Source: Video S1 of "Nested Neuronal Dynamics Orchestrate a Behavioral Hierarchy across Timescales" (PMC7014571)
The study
The authors combine posture tracking, calcium imaging and neuron silencing in the nematode Caenorhabditis elegans to ask how neuronal activity relates to locomotion on different timescales.

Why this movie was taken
It extends earlier imaging of the head ganglia to the whole nervous system in an animal that cannot move. A young adult hermaphrodite (lite-1 background) expresses nuclear-localised GCaMP6f in all neurons (Punc-31 promoter); grey spots are brighter when calcium is higher. It is held in a curved microfluidic channel with tetramisole (paralysis) and histamine, which silences the quiescence-promoting neuron RIS through a HisCl channel, at 21% oxygen. Single view, maximum intensity projection, deconvolved: upper right, head ganglia; lower right, tail ganglia; the other neurons, along the curve, ventral nerve cord. 30 planes 1 µm apart, about 3 volumes per second, for 30 min, played at 60x real time. No clock. Scale bar 20 µm.

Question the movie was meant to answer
How does neuronal calcium activity change over time in the head, ventral nerve cord and tail of an immobilised worm, and how, if at all, do the regions relate to one another?

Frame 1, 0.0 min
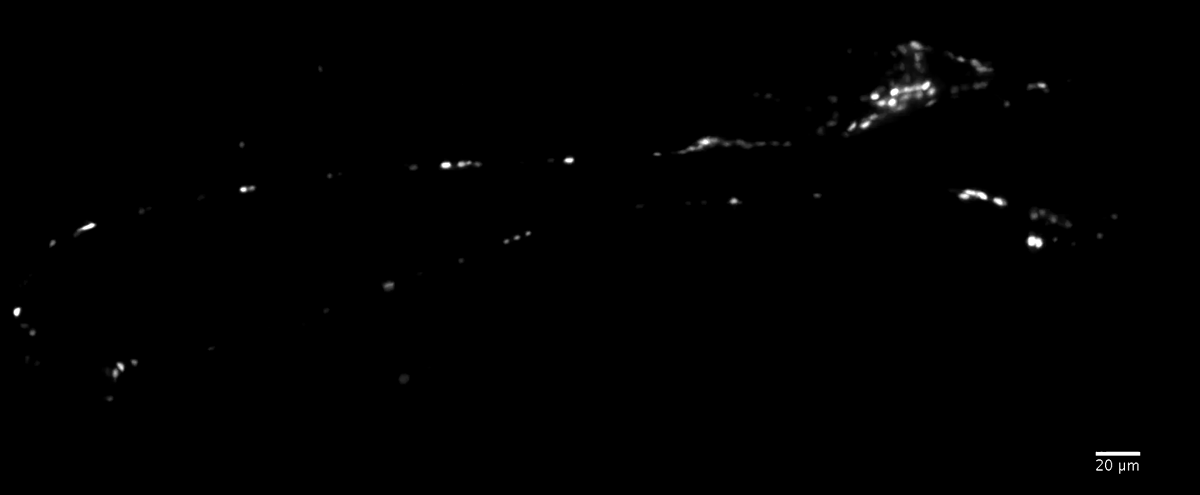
The worm's nervous system of about 300 neurons is laid out here along its body axis: sensory neurons, interneurons and head motor neurons in the ganglia around the pharynx, body motor neurons strung along the ventral cord, and preanal and lumbar ganglia in the tail. From other work, command interneurons such as AVA and AVB, with cell bodies in the head and axons running down the cord, drive the A-type (reverse) and B-type (forward) motor neurons. Tetramisole holds the muscles contracted by activating their acetylcholine receptors, so rhythmic feedback from movement is largely removed. With RIS silenced and oxygen at 21%, an arousing level, sleep-like quiescence should be disfavoured. The experiment asks what dynamics the neurons then generate, and whether head, cord and tail share them.

At the start, calcium signal is uneven in every region. A subset of head neurons is bright among dimmer neighbours, scattered cord neurons are bright between faint ones, and a compact group, probably in the preanal ganglion, and a pair further back outshine the adjacent tail cells. This suggests that no region is globally silent, but GCaMP6f expression also differs between cells, so one frame cannot separate active neurons from strongly expressing ones. Changes within each cell will tell.

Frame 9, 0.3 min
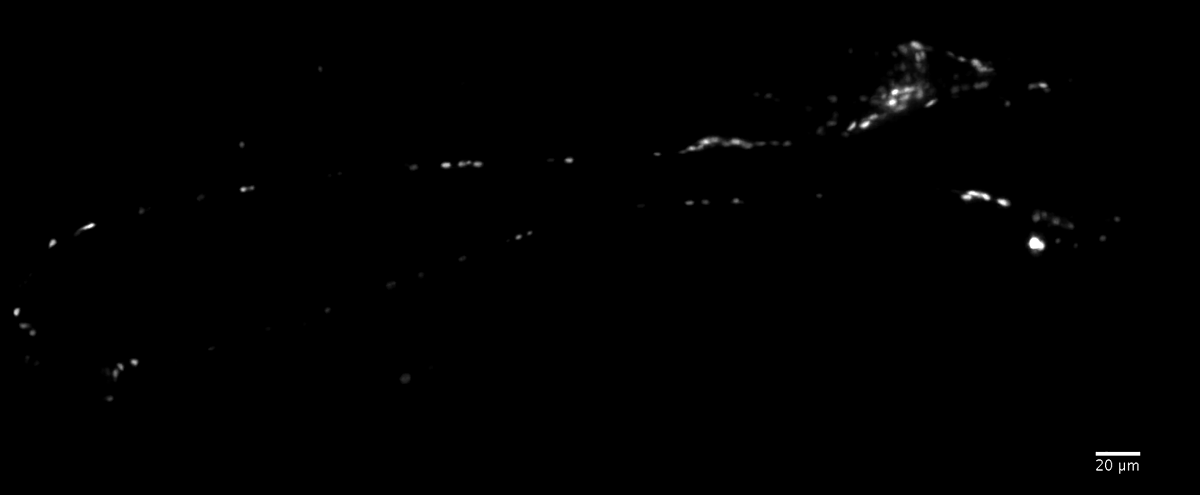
The nervous system switches between two activity patterns, and the head, cord and tail take part within the same interval. Little changes over the first several seconds. By 0.3 min, several of the brightest head neurons have lost calcium signal, and a scattered set of ventral cord neurons has dimmed with them. Other cord neurons, often right beside the dimming ones, have brightened, including cells behind the head, at mid-body and toward the tail. The bright tail pair also gains signal, while the probable preanal group stays high.

Opposite changes in neighbouring cells argue against bleaching or a focus shift, and show that part of the initial unevenness was activity. Interleaved A- and B-type motor neurons driven by opposing command interneurons would produce this pattern. The worm is probably passing from one fictive motor command to the other, perhaps reverse to forward, but without cell identities the direction is a guess. Because the muscles are paralysed, the switch does not require actual locomotion.

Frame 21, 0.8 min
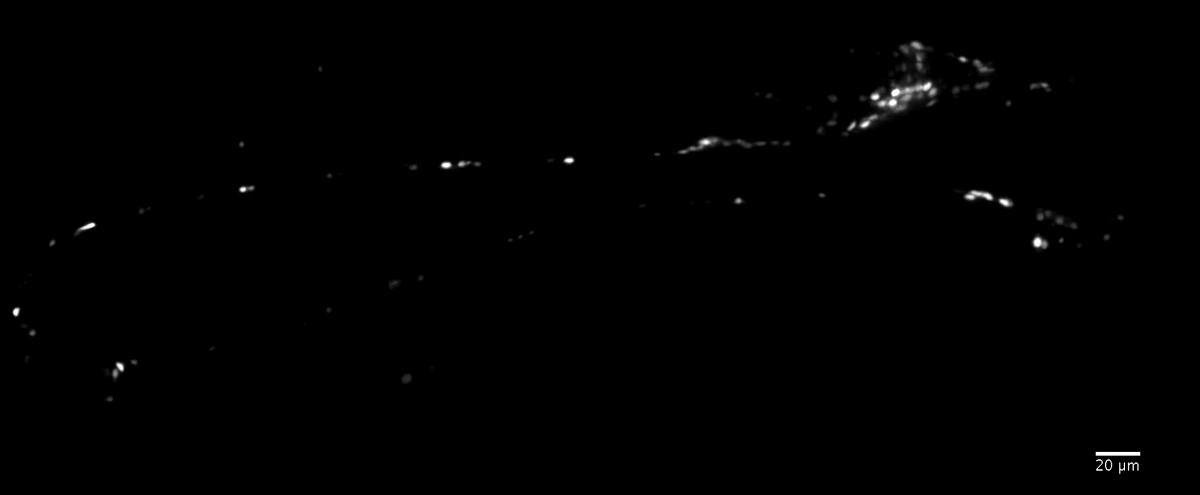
The nervous system switches again within about 10 s and then largely holds the new pattern. Between 0.3 and 0.5 min a row of neurons in the head ganglia brightens. Over the same seconds single cord neurons strengthen behind the head, at mid-body and around the bend, while close neighbours fade, as do several cells toward the tail. By 0.8 min these differences have sharpened.

The rapid onset and longer plateau fit alternation between persistent command states. This exchange roughly opposes the previous one, so probably the earlier motor command has returned, with one motor neuron class recruited along the cord as the other falls silent. Which class is forward or reverse remains a guess.

The tail is less uniform. The probable preanal group barely changes, while the bright pair loses signal overall, one member more than the other, after a partial recovery near 0.7 min. That pair may therefore carry a sensory or local signal only loosely tied to the shared command.

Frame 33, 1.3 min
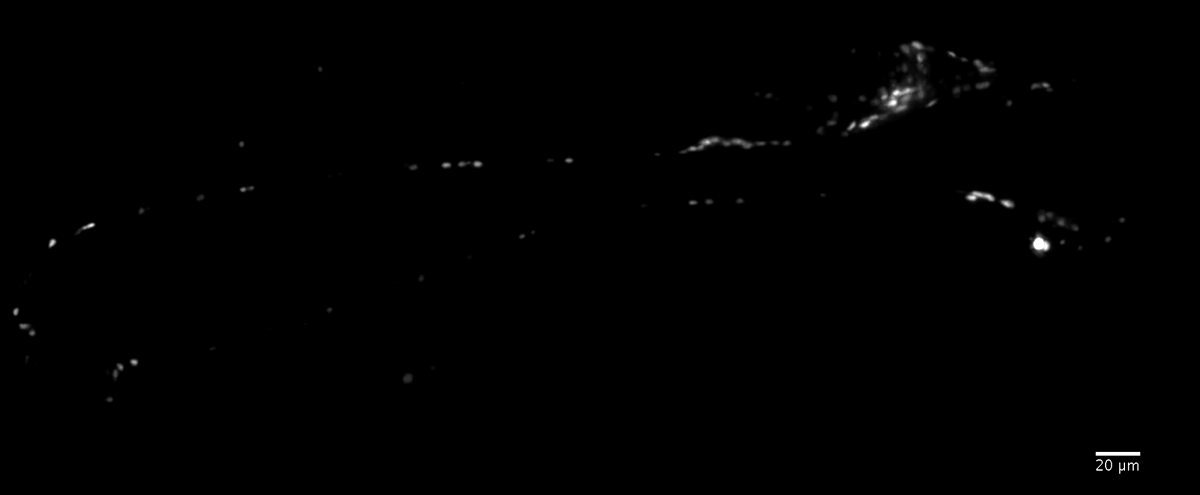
The nervous system makes a third switch, returning towards the pattern of 0.3 min. The previous state holds through 1.0 min, then gives way within about 10-15 s. Much of the head-ganglion row that had been recruited loses calcium, although a few neighbours stay bright. The strongest cord neurons behind the head, at mid-body and around the bend fade, while cells beside them brighten, as do two neurons along the cord toward the tail. This reciprocal exchange along the whole cord again fits one command silencing a motor neuron class as the opposing class is recruited. With movement blocked, rhythmic bending cannot be driving it.

The tail pair brightens strongly over the same seconds, as it did at the first switch, so my suggestion that it is only loosely tied to the shared command looks weaker. A forward-command cell such as PVC could behave this way if this is the forward state, but an independent tail rhythm that happens to coincide remains possible. The probable preanal group stays active, slightly dimmer.

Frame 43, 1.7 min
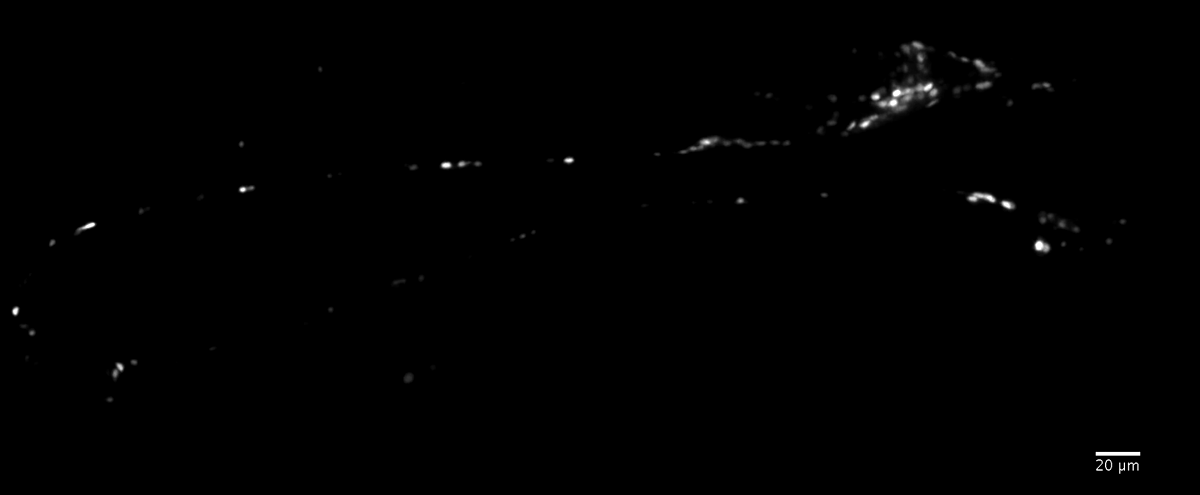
The nervous system makes a fourth switch, back to the pattern of 0.8 min, after the opposing state lasted only about 20 s. The head row regains calcium abruptly around 1.4 min. A more posterior head neuron joins by 1.6 min, so recruitment is staggered. Selected cord neurons behind the head, at mid-body and around the bend start rising in the same window and keep strengthening to 1.7 min while close neighbours fade. This slower build-up probably reflects sustained command drive plus slow nuclear GCaMP6f signals, so it cannot show that head cells lead.

The tail pair dims steadily as the head row rises, the third opposite-going switch in succession. A shared command is now more likely than a coincident tail rhythm. In the probable preanal group, the rearmost cell brightens slightly.

In other immobilised-worm recordings, reverse command recruits many head neurons together with AVA, so this may be the reverse state, but that remains a guess.

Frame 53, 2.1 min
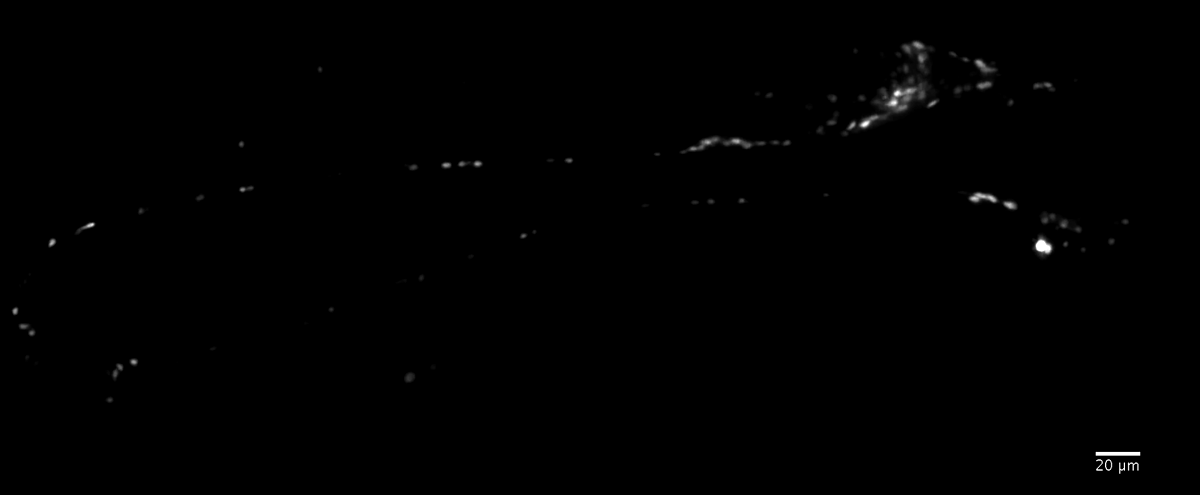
The nervous system makes a fifth switch, ending a state that lasted roughly 30 s and returning towards the pattern of 0.3 and 1.3 min. Several cells in the recruited head row are already losing calcium by 1.9 min, while the strongest cord neurons have dimmed only slightly. Those cord cells then fade together behind the head, at mid-body and around the bend. Their neighbours gain signal, as do neurons just behind the head and along the cord toward the tail. The stepwise decline may mean motor neuron drive outlasts part of the head ensemble, but different calcium clearance rates would look the same.

One member of the tail pair brightens first and its partner follows by 2.1 min. This is the pair's fourth successive change opposite to the head row, so coupling to the shared command is now well supported, though its route is unknown. The rearmost probable preanal cell dims, reversing its earlier rise, so that group is not wholly independent of the switching.

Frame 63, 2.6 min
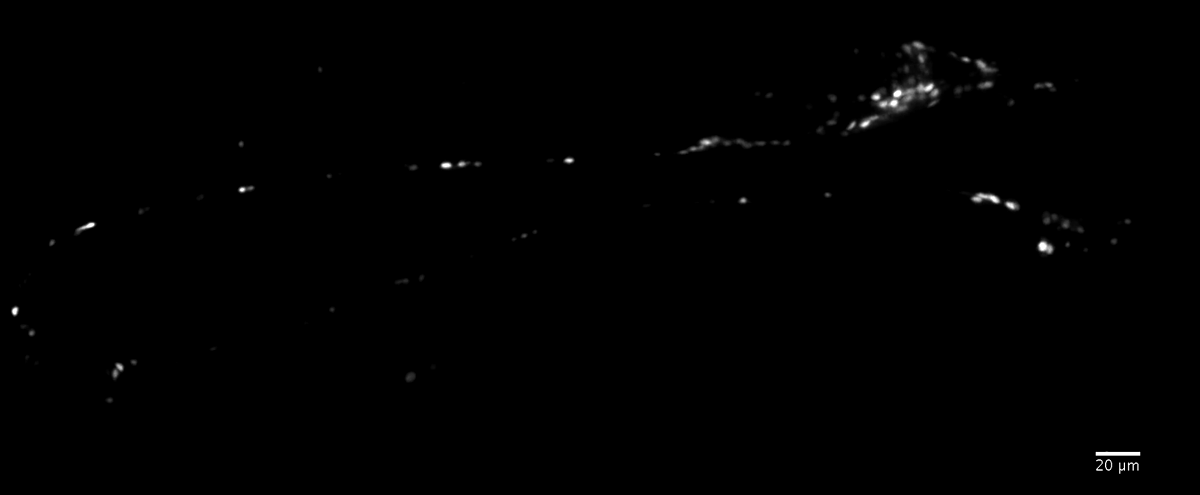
The nervous system makes a sixth switch, back to the pattern of 0.8 and 1.7 min, after the opposing state lasted only about 10-15 s. The head-row state has so far usually been the longer one, at about 35-50 s. Unequal dwells alone cannot tell irregular switching from a lopsided rhythm, in which one phase is always shorter.

Recruitment in the head is again staggered: anterior cells of the row regain calcium by 2.2 min and the more posterior neuron by 2.3 min, while one elongated head neuron dims. The same cord neurons as before strengthen behind the head, at mid-body and around the bend, mostly by 2.3-2.4 min. Their neighbours fade, as do most cells just behind the head. Toward the tail, two cord neurons brighten beside others that dim. Such repeatable membership fits fixed, interleaved motor neuron classes under opposing commands.

Both cells of the tail pair lose signal, their fifth change opposite to the head row, and the rearmost probable preanal cell brightens slightly again. That cell's coupling now looks reproducible, so the tail seems to hold members of both states.

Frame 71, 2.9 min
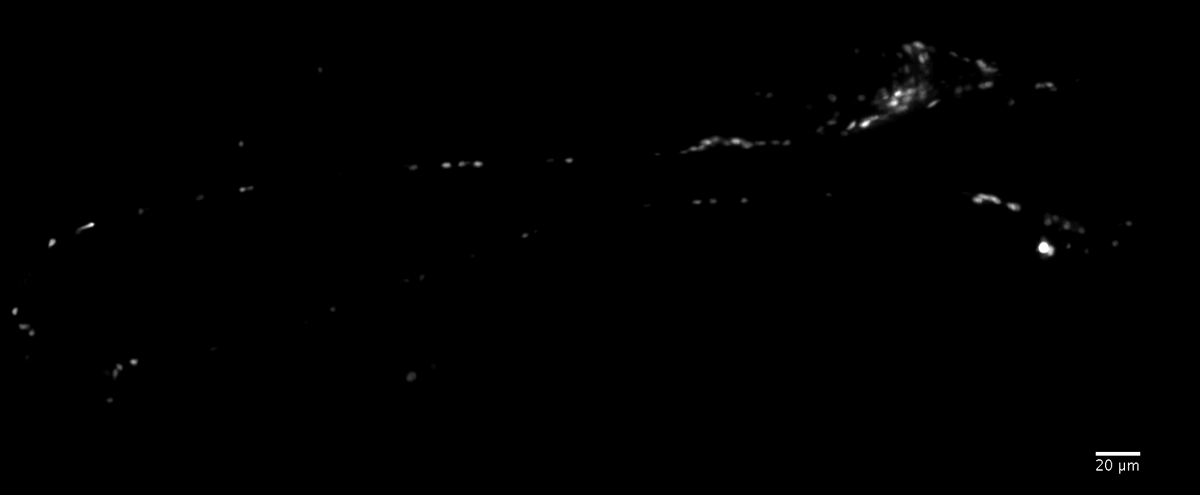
The nervous system makes a seventh switch, leaving a state held for about 30 s and returning towards the pattern of 0.3, 1.3 and 2.1 min. Little changes until 2.7 min. By 2.8 min several head-row neurons have lost most of their calcium, while two bright central ones decline more slowly. The strongest cord neurons behind the head, at mid-body and around the bend have begun to fade by then and drop further by 2.9 min. Their neighbours brighten, as do neurons just behind the head and two cord cells toward the tail, beside one that dims. The head again falls ahead of much of the cord, as at 2.1 min, but differing calcium clearance could still explain that order.

The elongated head neuron that dimmed at the last switch now brightens, so the head probably holds members of both states too. The tail pair rises, its sixth change opposite to the head row, and the rearmost probable preanal cell dims. Recurrence of the same opposing sets without movement supports a centrally generated, body-wide command.

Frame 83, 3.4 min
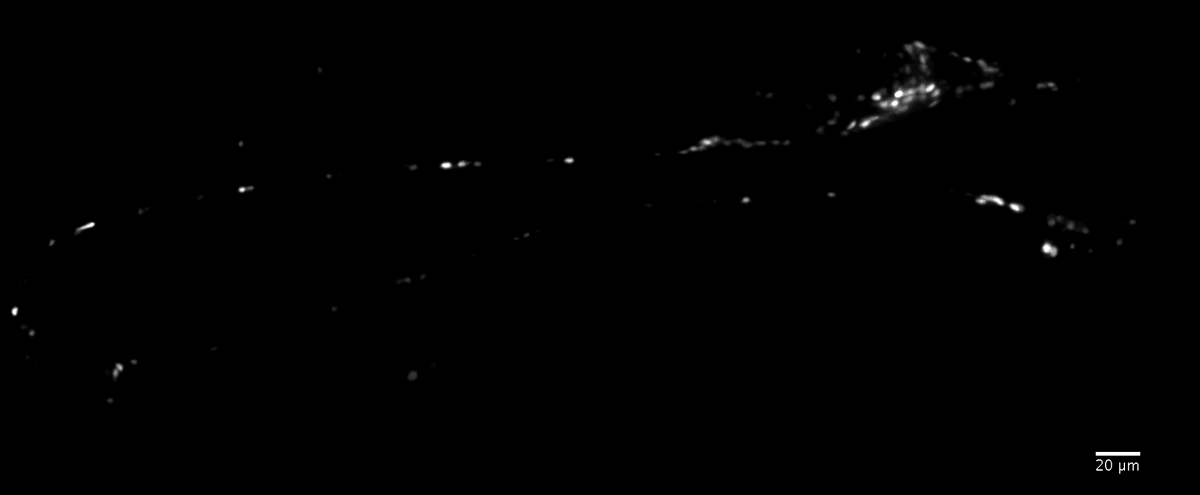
The nervous system makes an eighth switch, returning to the pattern of 0.8, 1.7 and 2.6 min after the opposing state lasted only about 15 s. Calcium rises first in anterior cells of the head row by 3.1 min, as the elongated head neuron dims. More posterior head cells follow within seconds, repeating the earlier recruitment order, which suggests a fixed sequence within the ensemble, though indicator differences could contribute.

The same cord neurons behind the head, at mid-body and around the bend brighten, mostly by 3.2 min and then plateau, while their neighbours and most cells just behind the head fade. Toward the tail, two cord cells strengthen as the two beside them dim.

The tail pair declines gradually, its seventh change opposite to the head row. The rearmost probable preanal cell brightens clearly, confirming its membership of this state. If this is reverse, it might be a posterior A-type motor neuron such as VA12 or DA9, whose cell bodies lie in that ganglion, but that identity is a guess.

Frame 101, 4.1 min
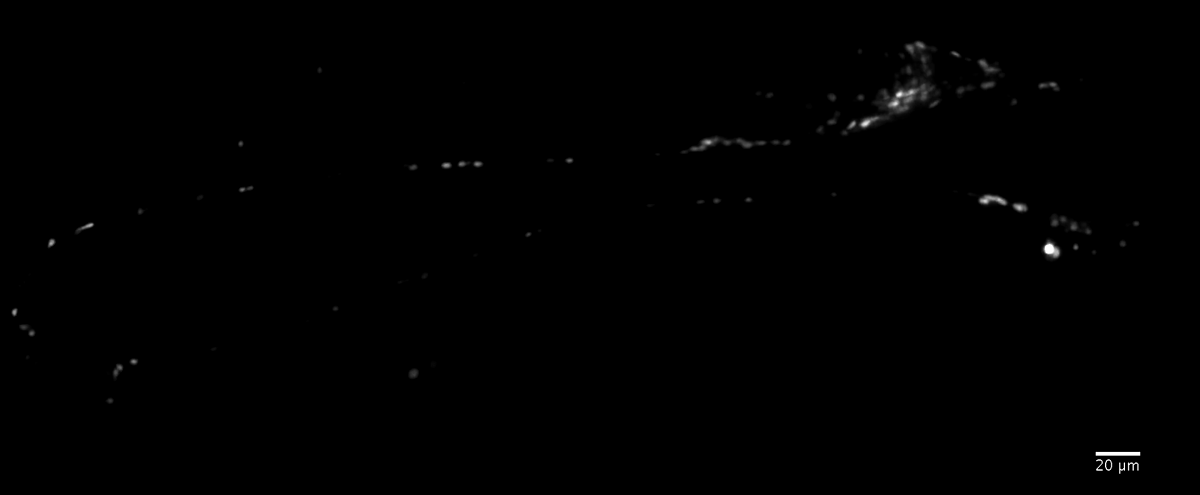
The nervous system holds one command state for roughly 60 s, the longest dwell so far, then makes a ninth switch between 4.0 and 4.1 min. Head-row recruitments have now come at about 0.4, 1.5, 2.2 and 3.1 min, roughly 45-65 s apart. That spacing could be a noisy rhythm of nearly one minute or loosely timed switching between persistent states.

Most of the head row and the strongest mid-body cord neurons stay active until 4.0 min. One cord neuron ahead of the bend and a few faint cells toward the tail already lose calcium during this plateau. Their drive may be adapting, so motor neurons probably follow the command with different persistence.

At the switch, the head row and its partner cord neurons drop together. Neighbours at mid-body and beside the bend brighten, as do two cord cells toward the tail, repeating the same opposing sets. The rearmost probable preanal cell dims further after a slight decline. In the tail pair, one member rises strongly, already starting by 4.0 min, but its partner changes little, so the two are not equally coupled to the command.

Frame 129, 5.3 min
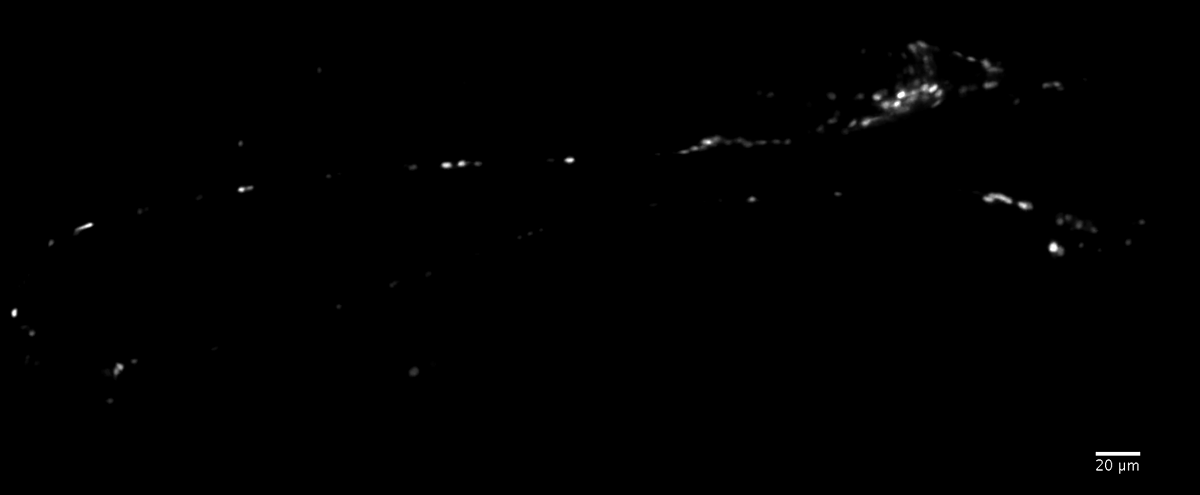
The nervous system makes three more switches, and its head-row bouts shorten to about 35 s. The opposing state entered at 4.1 min is over by 4.3 min. The head-row state then lasts through 4.7 min, yields to the opposing state seen at 4.9 min, and is back by 5.1 min. Head-row recruitments still arrive roughly every 45-70 s, so the bouts vary in length while the alternation keeps a loose rhythm of a little under a minute.

In both recruitments, much of the head row is already bright at 4.3 and 5.1 min, while its partner cord neurons at mid-body and around the bend gain further calcium over the next 10 s or so. This fits a head command that drives motor neurons progressively, though slow nuclear calcium signals could look the same. Interleaved neighbours change oppositely, including the cell ahead of the bend and two cord cells toward the tail.

One member of the tail pair falls, rises and falls against the head row. Its partner changes less, strengthening the case for unequal coupling. The rearmost probable preanal cell again follows the head-row state.

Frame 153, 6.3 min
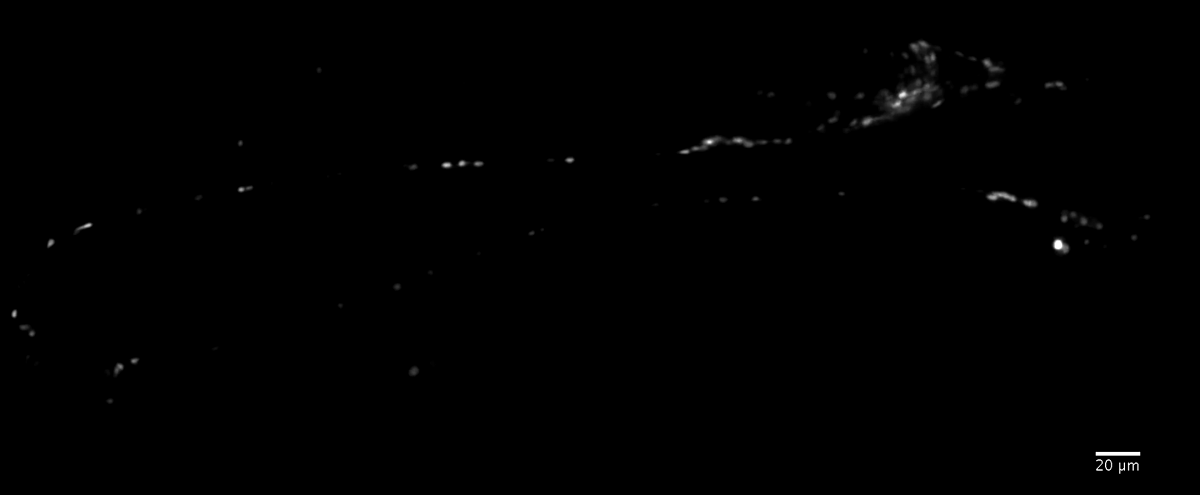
The nervous system makes three more switches, and its latest head-row state lasts only about 25 s, the shortest yet. The head row is failing by 5.7 min, the opposing set is active at 5.8 min, the head row is back by 5.9 min, and it has collapsed again by 6.3 min.

Cord neurons partnered with the head row lag in both directions. They remain fairly bright as head cells fall, and are only partly recovered at 6.0 min when the head row is nearly restored. The partner cell nearest the head does not regain its 5.3 min level before this brief state ends. Motor neurons probably integrate the command over several seconds, so a short bout recruits some only partially, though slower calcium handling could mimic this.

In the tail, one member of the pair again mirrors the head row, rising as it fails near 5.7 min, with little change in its partner. The rearmost probable preanal cell follows the head row, so the brief bout still reaches the tail.

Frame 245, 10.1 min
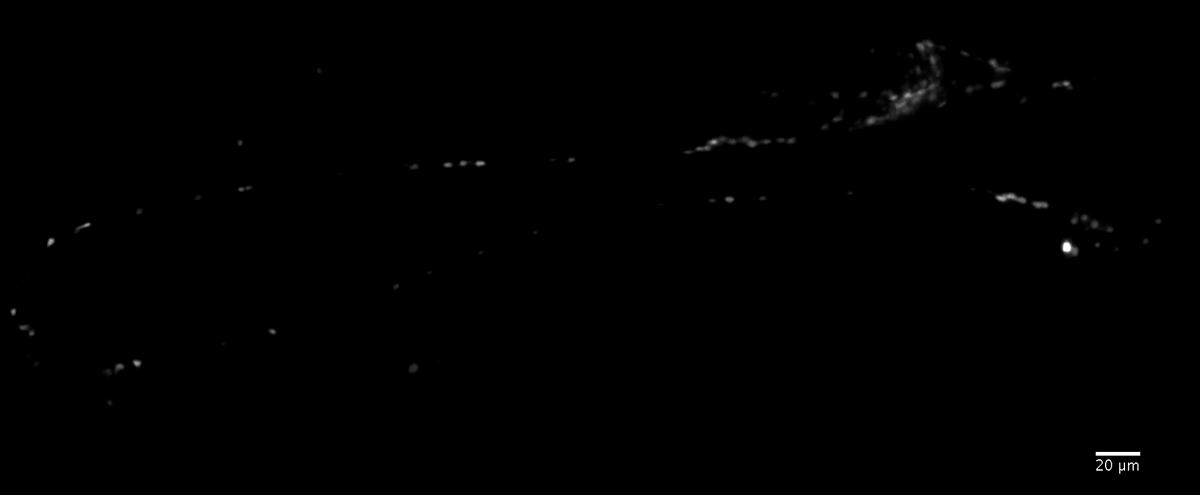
The nervous system keeps alternating between the same two command states, with eight more switches. Head-row states begin at about 6.6, 7.4, 8.2 and 8.9 min, separated by opposing states of only 10-20 s near 7.3, 8.1 and 8.8 min. Recruitments 45-50 s apart form a fairly regular rhythm. It breaks at the last one: that head-row state holds for about 65 s and gives way to the opposing state at 10.0 min.

Such timing could come from the command circuit itself. In other work, A-type motor neurons cut off from premotor interneurons oscillate with a cycle near 50 s [PMC5780044], so a motor-neuron or other body rhythm could also contribute.

At 8.2 min anterior head-row cells are bright while their cord partners are still dim, so the head again recovers first. One cord neuron just behind the head is strongest at 7.6 min, perhaps reflecting sustained drive. In each opposing state the interleaved cord neurons reappear, and the dominant tail-pair cell brightens again, with little change in its partner. Such reproducibility after ten minutes of paralysis argues that the switching needs no rhythmic body bending.

